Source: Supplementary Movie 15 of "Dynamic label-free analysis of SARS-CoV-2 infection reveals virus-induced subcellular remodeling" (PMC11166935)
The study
The authors film cultured human U2OS cells expressing the viral receptor ACE2 by holotomographic microscopy, without dyes, and use machine learning to find and measure cells and organelles over time. Conditions include uninfected cells and cells infected with the Wuhan or Omicron BA.1 strain.

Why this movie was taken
It is one of four representative movies of cells infected with Omicron BA.1 (the "O" label fits this). Both panels show the same field. Right: refractive index in grey; brighter means higher index, which relates linearly to biomolecule content (dry mass). Left: the same signal with computer-predicted masks: nuclei cyan, nucleoli magenta, mitochondria red, lipid droplets green; thin pale lines outline segmented cells. Colours are predictions, not stains. Images are 2D maximum projections from -2 to +6 µm around focus. The clock runs from 0h00 (first digit partly hidden) to 34h30min, about 30 min per frame. Imaging reportedly began 2-3 h after infection; whether clock zero is infection or imaging start is unsure. Scale bar 20 µm.

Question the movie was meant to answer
How, if at all, do the cells and their nuclei, nucleoli, mitochondria and lipid droplets change over time after infection with Omicron BA.1?

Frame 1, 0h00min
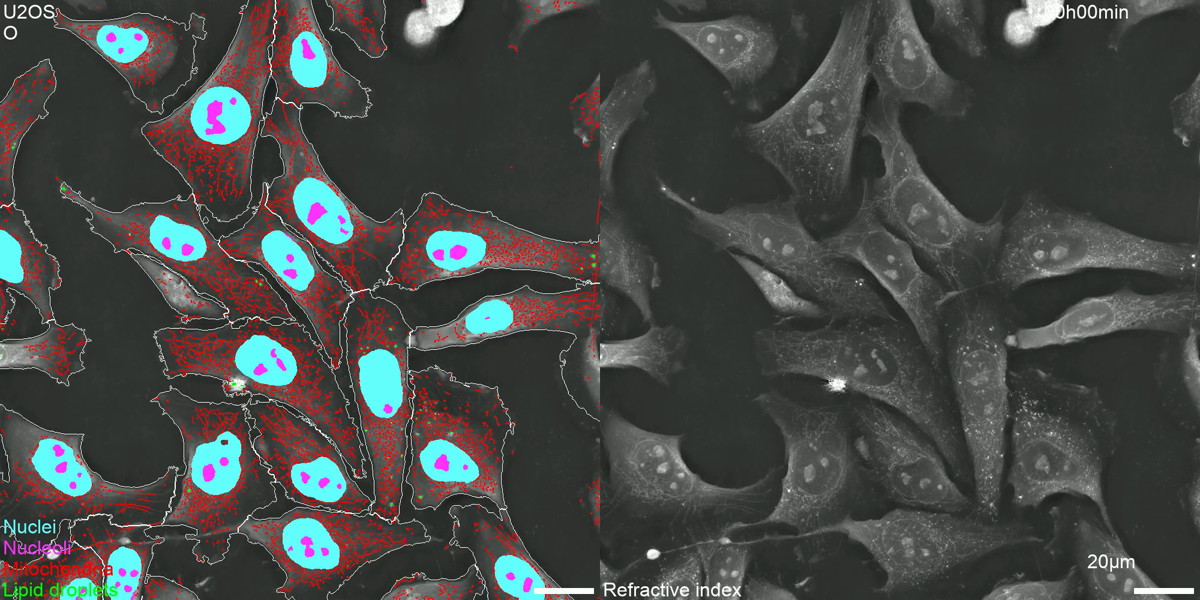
These U2OS cells are human osteosarcoma cells engineered to carry ACE2, the receptor that SARS-CoV-2 spike binds to enter. In other work, the virus then builds replication compartments from ER membrane, suppresses host protein synthesis, and can make neighbours fuse when spike reaches the cell surface. The movie asks how far Omicron BA.1 remodels four structures: the nucleus; the nucleoli, which make ribosomes; the mitochondria, which supply ATP; and the lipid droplets, which store neutral fat. Nothing here labels virus, so infection of any one cell must be inferred from its later behaviour.

At this early point most cells still look healthy. They adhere and spread as spindles and polygons, touching neighbours but leaving open substrate. Nearly all show a single smooth, oval nucleus with one to several nucleoli, dense with RNA and protein and therefore high in refractive index. Mitochondria run as threads and short rods through the cytoplasm, out toward the cell edges, and predicted lipid droplets are few. The exceptions are rounded, very dense cells at the upper edge, either dividing or dying, and a small compact cell with no predicted nucleus. If imaging began only 2–3 h after infection, these are probably culture background rather than viral damage. This is the baseline for what follows.

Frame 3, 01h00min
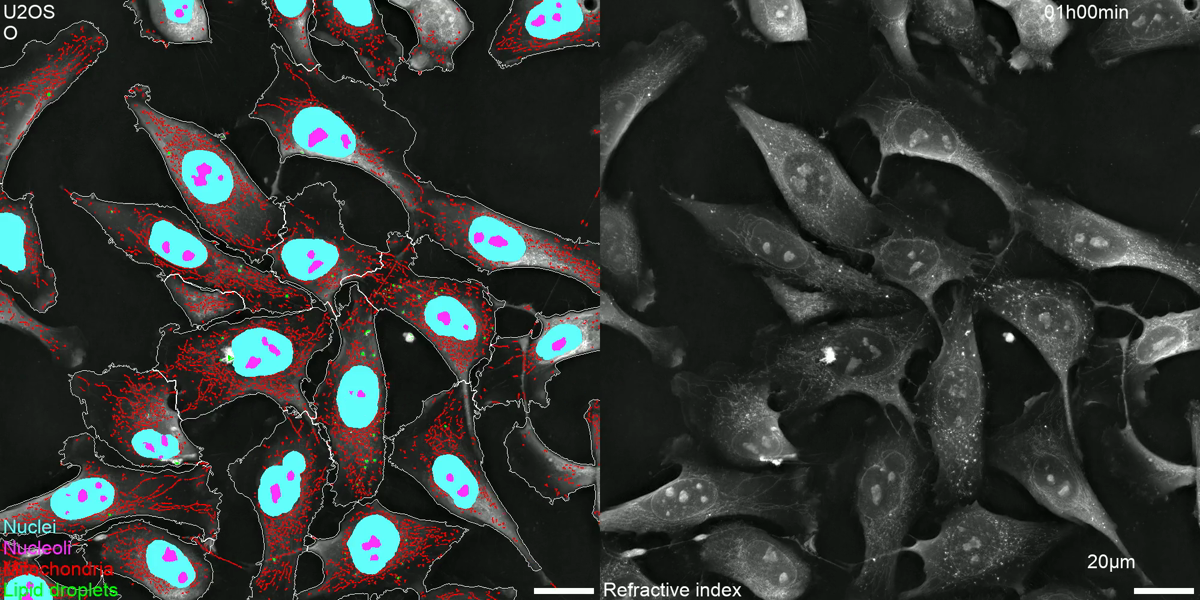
The cells are mainly crawling, with no clear organelle damage yet. The droplet-bearing cell right of the central spindle moves its nucleus roughly 50 µm toward the top of the field in an hour. It spreads its broad end ahead and is left with a thin tail behind. A cell from below the spindle appears to move left, ending with its nucleus behind a wide lamella. This front–rear polarity fits actin-driven protrusion with myosin-driven rear retraction, which needs working adhesions and ATP. Such motility is normal for sparse U2OS cells and is not evidence of infection.

Nuclei remain single, nucleoli dense, and mitochondria thread-like. The central spindle has slightly more predicted lipid droplets, but the counts are too small to call accumulation.

At the upper edge, a dense cell now has a spread outline where rounded cells sat earlier. If it is one of them, re-spreading after division becomes likelier than death, but its identity is uncertain at the field border.

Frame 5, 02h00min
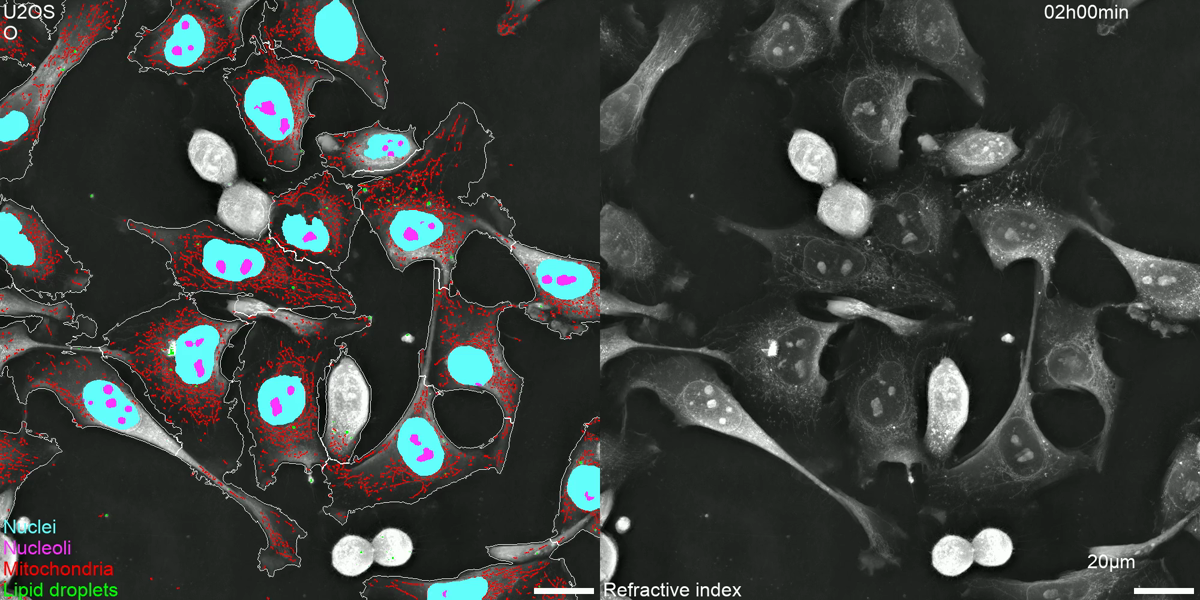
Several cells are dividing, so the mitotic machinery still works in at least part of this population. The upper spindle cell and a cell at the lower edge, both spread with nucleoli at 1h00, detach most of their margins and round up. In the upper one a dense bar across the middle fits chromosomes aligned at metaphase. Each is now a pair of compact, touching daughters, so anaphase and furrowing took under about 30 minutes, driven by spindle microtubules and an actomyosin ring.

The droplet-bearing central spindle has now contracted into a dense body. Its nucleoli were small and scattered beforehand, so it is probably entering mitosis, when nucleoli disassemble, though early death remains possible. The missing nucleus and sparse mitochondria masks in these thick cells are prediction failures, not organelle loss.

Division makes the earlier reading of the upper-edge rounded cells as mitotic more plausible. Spread neighbours keep thread-like mitochondria and mostly normal nucleoli, with no clear viral effect.

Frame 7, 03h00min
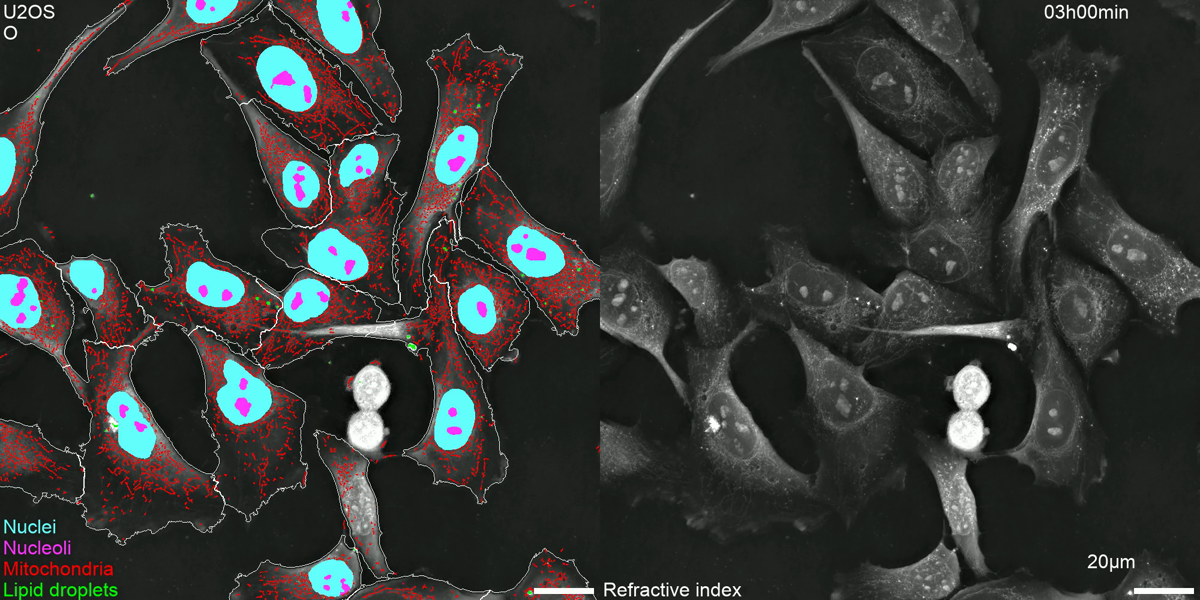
The central droplet-bearing cell has now divided, which settles that its contraction was mitotic rounding, not death. By 2h30 it had become two dense round cells. They still touch and stay rounded at 3h00 with small projections at their margins, probably blebs or early protrusions as the cortex relaxes.

The earlier daughter pairs are leaving mitosis. Upper daughters flattened within about 30 minutes, regaining adhesions, threads of mitochondria and single nuclei, then moved well apart. Their prominent nucleoli mean nuclear envelopes have re-formed and nucleoli have reassembled, which in other cells depends on RNA polymerase I transcription resuming. The lower pair has also spread; one daughter remains narrow, dense and without a predicted nucleus, probably because it is still thick.

The neighbour whose nucleus seemed split at 2h30 is again a single smooth oval, so that was a mask gap, not fragmentation. Full division and recovery in several cells, with few droplets, still show no clear viral effect.

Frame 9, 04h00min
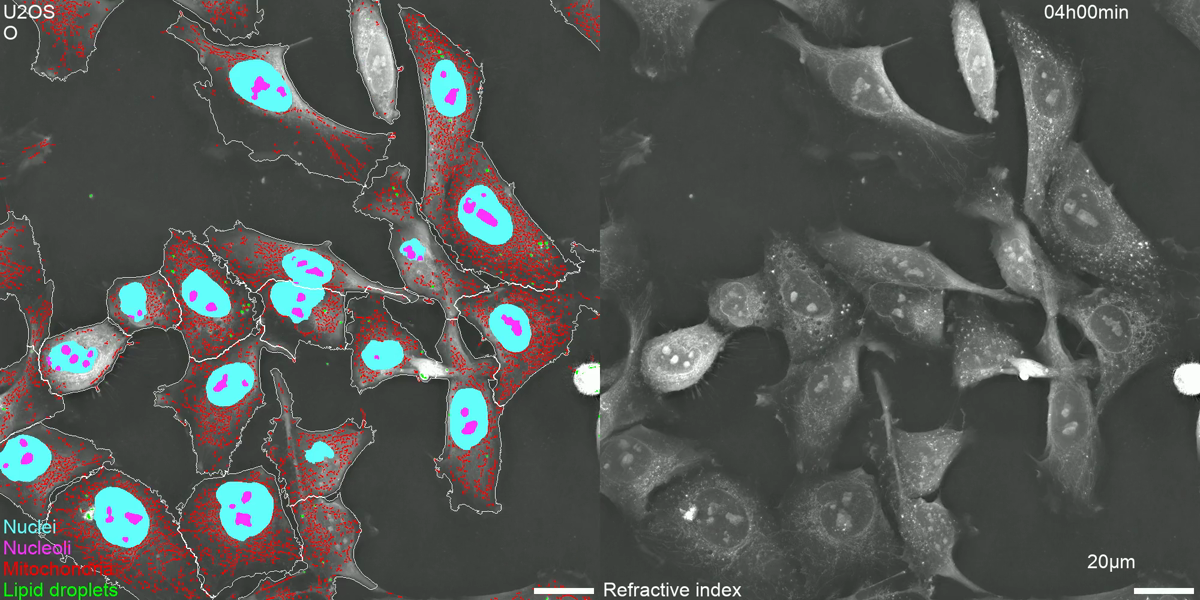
The central daughters finish leaving mitosis. By 3h30 both have flattened from spheres and begun spreading, and at 4h00 they lie apart as separate cells, so cytokinesis succeeded. Predicted nuclei reappear, small and initially irregular, as expected while envelopes and chromatin re-expand.

Another cell, at the left, reverses this: spread at 3h30, it is now compact and denser, with fine retraction fibres left on the substrate. Its nucleoli are still distinct, so it may be early in mitotic rounding, but stress or simple retraction is equally possible. The lower-left cell pulls in its long tail and broadens, showing that motility continues.

Mitochondria are now predicted as short dots rather than threads in nearly every cell. Fragmentation could do this, but the empty background brightens at the same time, so a focus or contrast shift is the likelier cause. Two nuclei abut near the centre, yet predicted outlines still separate their cells: overlap or contact, not demonstrated fusion. Droplets remain few, with no clear viral effect.

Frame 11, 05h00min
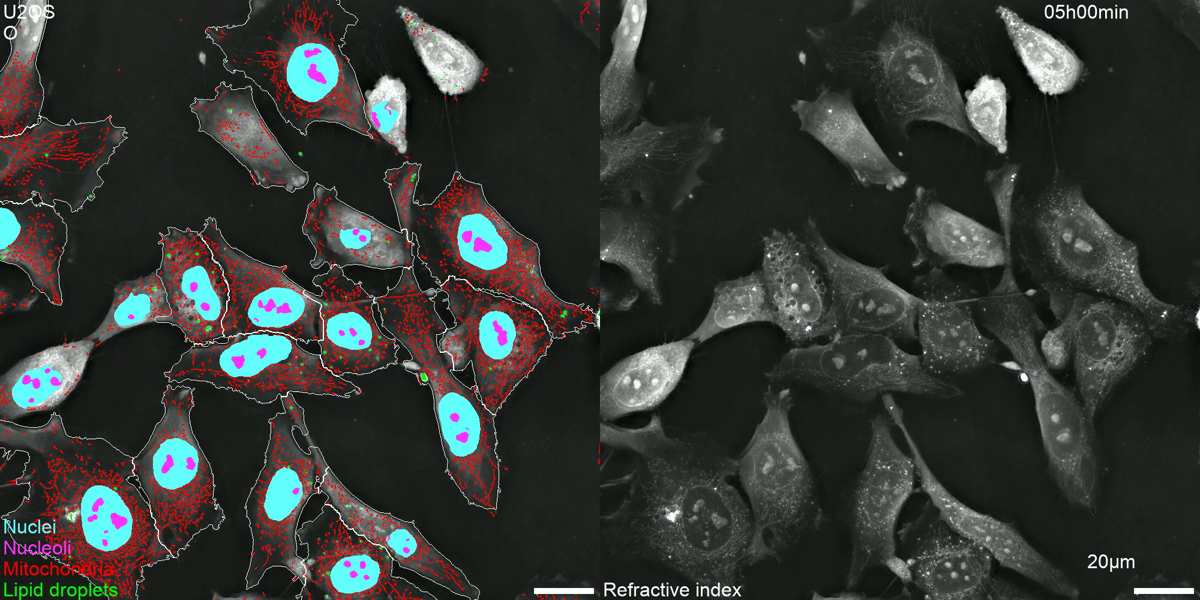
The cells are still migrating and recovering from division, and thread-like mitochondria are again visible in well-spread cells. Since those threads return as the background darkens, the dots at 4h00 mainly reflected focus or contrast, not lasting fission. Both daughters of the central division have re-formed large nuclei with nucleoli. One lies below centre; its sister, speckled with dense puncta, has settled among the central cells. The cell now stretched into a dense spindle beside the lower daughter comes from the earlier division at the lower edge. The cells whose nuclei abutted now separate along a clear border, so they had not fused.

At upper right, a spread cell contracts within about 30 minutes into a dense body, leaving long retraction fibres to its neighbour. Pre-mitotic rounding, tail retraction or stress could all explain this. The compact left cell keeps distinct nucleoli an hour on, which argues against early mitosis.

Low-index vacuoles are now plainer around the nuclei in two cells, one beside a narrowed, indented nucleus. They are probably fluid-filled endosomes or macropinosomes; a viral cause is possible but unproven. Predicted droplets remain sparse.

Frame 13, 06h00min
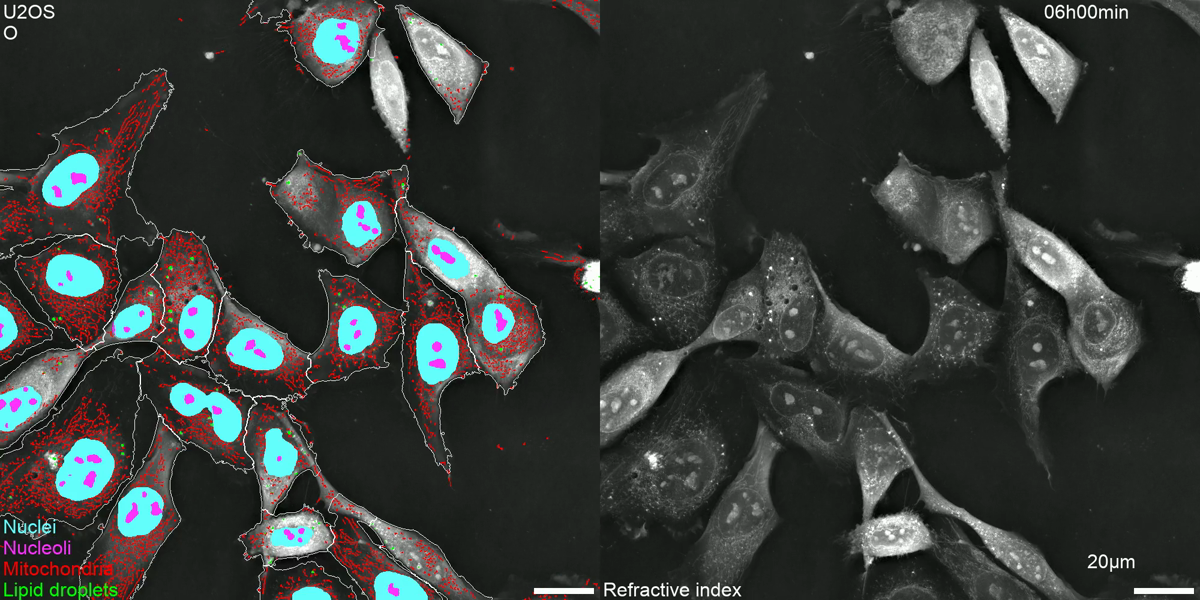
Several cells are contracting and relaxing without dividing, so compaction alone marks neither mitosis nor death. The small dense cell at the top balls up with large blebs at 5h30, then is a smooth spindle at 6h00. Such blebs form when actomyosin pressure tears membrane from the cortex; their rapid loss argues against apoptosis. The upper-right cell that contracted earlier begins to re-spread undivided, with nucleoli intact, which favours reversible retraction. Meanwhile, a cell at the right and one at the lower edge become narrower and denser but keep their nucleoli.

Near the centre, one nucleus folds from an oval into a horseshoe by 5h30, with mitochondria in the hollow, and is two-lobed at 6h00. Cytoskeletal tension, a crowded centrosomal region or viral compartments could indent it; fusion is not shown.

The left vacuolated cell now has fewer vacuoles, fitting transient endosomes or macropinosomes better than progressive damage. Spread cells keep mitochondrial threads and few droplets.

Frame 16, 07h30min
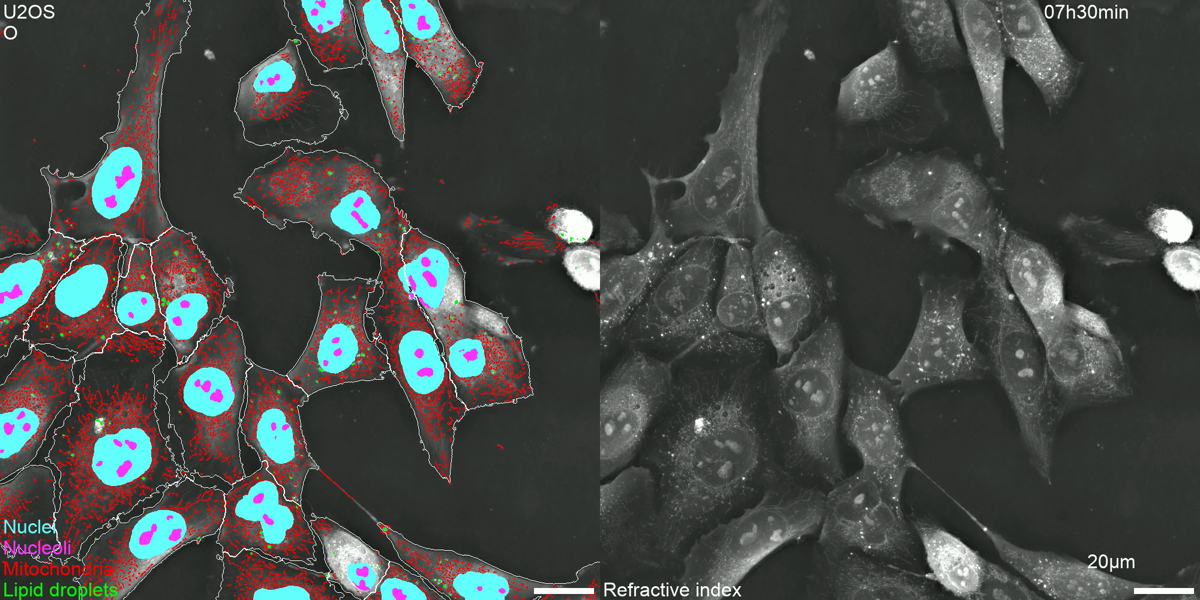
Division continues while crawling cells pack into a nearly continuous sheet at lower left. At the top, the broad cell has very probably divided: it is partly rounded with hazy nucleoli at 6h00, and at 6h30 two spheres joined by a thin bridge each hold a dense chromosome mass. By 7h00 flat cells with nuclei occupy the area. Two rounded, dense cells at the right edge may also be sisters, or dying.

The compact left cell has flattened without dividing, confirming reversible retraction. The dense cell near the lower edge remains contracted.

The lobed nucleus is predicted as separate, joined, then several-lobed, within one cell outline. These mask switches do not show fragmentation, but its abnormal shape has now lasted about two hours. Persistent cytoskeletal tension, an earlier mitotic error or viral compartments could cause it. In a left-hand cell, predicted nucleoli dwindle and vanish, yet pale, irregular nucleoli stay visible in refractive index, so they have lost contrast rather than disassembled.

The left vacuolated cell, although its vacuoles thinned out, still keeps a cluster beside its indented nucleus, so they are not merely transient. Mitochondria stay thread-like. Predicted droplets are still small, but their total area has roughly quadrupled since the start, an early sign of accumulation.

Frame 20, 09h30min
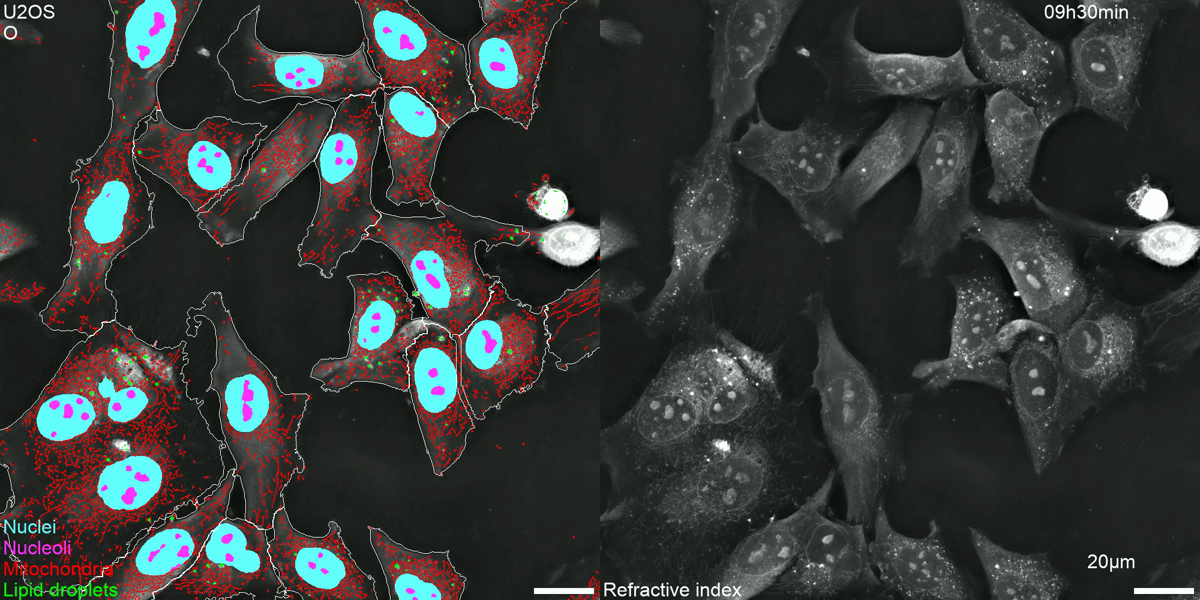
Some neighbours may now be fusing, the first shape change that could plausibly be viral. The vacuolated cell and the narrow cell beside it lose their border by 8h00. Their two nuclei then stay side by side in one continuous cytoplasm through 9h00. By 9h30 the predicted outline also encloses two neighbours, including the large cell below. Spike binding ACE2 on adjacent cells could drive this, though in other work BA.1 spike is poorly fusogenic compared with earlier strains [PMC10866063]. The multinucleate outline remains provisional: a third cell included at 8h00 crawled away again by 8h30, so overlap can mimic fusion.

That departing cell keeps almost no predicted nucleoli, but pale, irregular nucleoli remain visible in its nucleus in refractive index. They have not disassembled; their low contrast could reflect nucleolar stress or focus.

The right-edge pair diverges: one elongates, while the other blebs and shrinks to a dense sphere, probably dying. The lobed nucleus persists in a spread cell. Most other cells keep crawling, with threadlike mitochondria and small but increasing droplets.

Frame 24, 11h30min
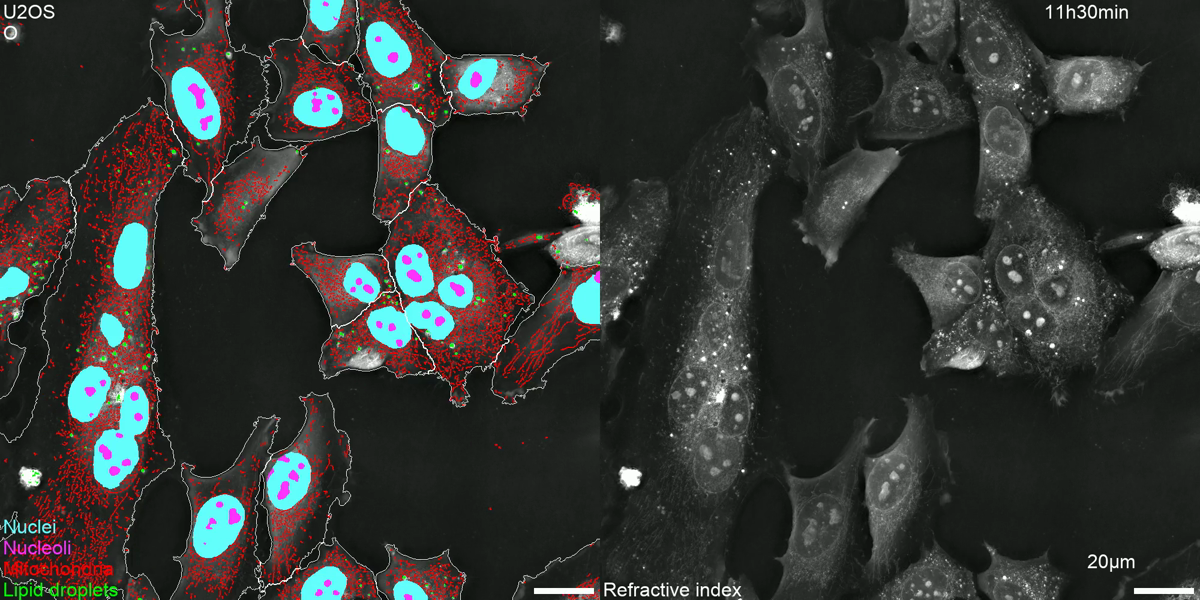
Cell fusion now looks probable. At lower left, the outline around the vacuolated group also takes in the elongated cell above from 10h00, and by 11h30 they form one long continuous cytoplasm. Its lower nuclei draw together around dense material, perhaps because microtubules and dynein gather nuclei near pooled centrosomes. Right of centre, three cells with distinct borders at 9h30 lose them by 10h00, spread as one, and their nuclei converge by 11h30. Spike–ACE2 fusion fits, but virus is not shown.

The upper-left partner is the cell that had crawled out of the group at 8h30, so it left only briefly. Predictions still miss its nucleoli, but they stay visible as pale patches in refractive index, fainter than those of the other nuclei.

Droplets are more conspicuous around the clustered nuclei. Their total in the field also rises, so this is partly accumulation and not only pooling. Many mitochondria there are short, but a right-edge neighbour keeps long threads.

Fusion is selective: a crawling cell joins the right-hand cluster yet regains a border. A smaller cell without visible nucleus, probably a cytoplast, blebs at 11h00 and recovers.

